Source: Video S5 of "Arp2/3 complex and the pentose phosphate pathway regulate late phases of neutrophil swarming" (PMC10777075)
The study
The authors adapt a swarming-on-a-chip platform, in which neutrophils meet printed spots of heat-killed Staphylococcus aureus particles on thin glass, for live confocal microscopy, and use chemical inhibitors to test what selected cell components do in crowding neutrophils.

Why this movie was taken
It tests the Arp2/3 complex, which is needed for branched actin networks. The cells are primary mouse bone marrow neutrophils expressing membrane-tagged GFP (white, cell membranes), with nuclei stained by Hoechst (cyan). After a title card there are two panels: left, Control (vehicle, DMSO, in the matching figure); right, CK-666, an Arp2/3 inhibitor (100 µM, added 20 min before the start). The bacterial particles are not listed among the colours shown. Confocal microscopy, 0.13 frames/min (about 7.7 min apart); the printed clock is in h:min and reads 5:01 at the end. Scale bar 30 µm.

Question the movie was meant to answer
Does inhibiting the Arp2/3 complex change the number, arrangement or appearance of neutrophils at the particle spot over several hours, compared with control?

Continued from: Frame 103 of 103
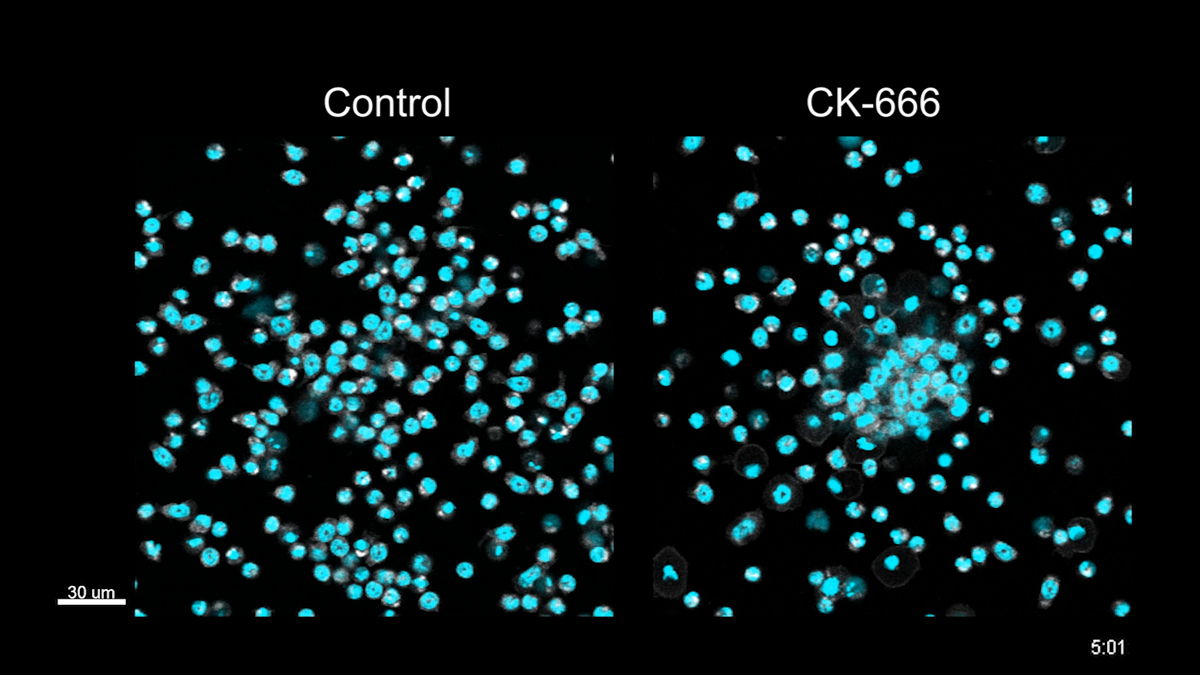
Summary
Neutrophils that contact the bacterial target probably release attractants such as LTB4, drawing in others that crawl on actin and myosin. Control cells had already formed a thick collar at 0:00 and closed its centre by 0:14. Their swarm then loosened progressively, with partial, ever weaker regatherings: pressed-membrane area fell from about 2,400 µm² at 0:14 to 1,500 at 2:08, 850 at 3:00 and 450 at 5:01. It ended dispersed, with neighbours still changing around a largely fixed cell.

CK-666 neutrophils began with about ten cells on target, gained about two dozen within one interval, and filled most of it by 0:37 to 0:45. This less densely packed swarm then stayed almost immobile while its membranes thinned, its nuclei dimmed, and cells in and beside it ballooned around shrunken nuclei. From 3:31 compact cells accumulated on two flanks, spanned most of the target by 4:01, and within about half an hour were nearly immobile too. Arrival may therefore be possible with linear actin and contractility, while branched actin probably supports cell shape, rearrangement and release.

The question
Partly. Arp2/3 inhibition did not prevent accumulation. CK-666 cells accumulated later and in a less densely packed first swarm (frames 43 to 52), but the two wells may have started at different stages. Arrangement differed: control cells changed places between images and dispersed, whereas most treated swarm cells kept their positions (frames 69 and 78), and the treated swarm ended more compact (frames 91 and 103). Appearance also differed, with thinning membranes, ballooned cells and spread neighbours mainly in the treated field. Image-to-image changes in nuclear brightness were often focal depth, but the loss of bright nuclei from 1:22 to 3:23 lasted. One swarm per condition, no exact cell counts inside dense clusters, no viability marker and possible off-target effects at 100 µM prevent a firm causal answer.

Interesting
1. CK-666 neutrophils accumulated in a second wave (3:31 to 4:01) over a static older layer, then stopped exchanging places. Dying cells may have renewed the attractant signal. I am fairly sure of the accumulation and the later immobility, but unsure of the trigger or whether cells came from outside. In other work, ARPC1B-deficient neutrophils adhere normally but hardly crawl from where they arrest (PMC8202084). Z-stacks with faster tracking, a death dye and LTB4-receptor blockade would test this.

2. Treated cells at the swarm's flank and spread cells beside it turned into thin-walled balloons with displaced nuclei; in two neighbours nuclear area fell roughly threefold from 0:22. A weakened cortex, swelling, large vacuoles or lytic death could explain this; small nuclei argue against chromatin decondensation. I am confident of the shapes, not the cause. Propidium iodide, a fluid-phase dye, the inactive analogue CK-689 and Arp2/3-deficient neutrophils would help.

3. Control neutrophils left the target, and the weak Hoechst signal in gaps over it was lower at the end. They may have eaten or carried off the particles, so the treated swarm could persist partly because its target was not cleared. I am unsure, because blur from nuclei adds to this signal and particles are not shown. Labelled particles, with uptake scored in both conditions, and washing out CK-666 late would separate poor clearance from failed release.

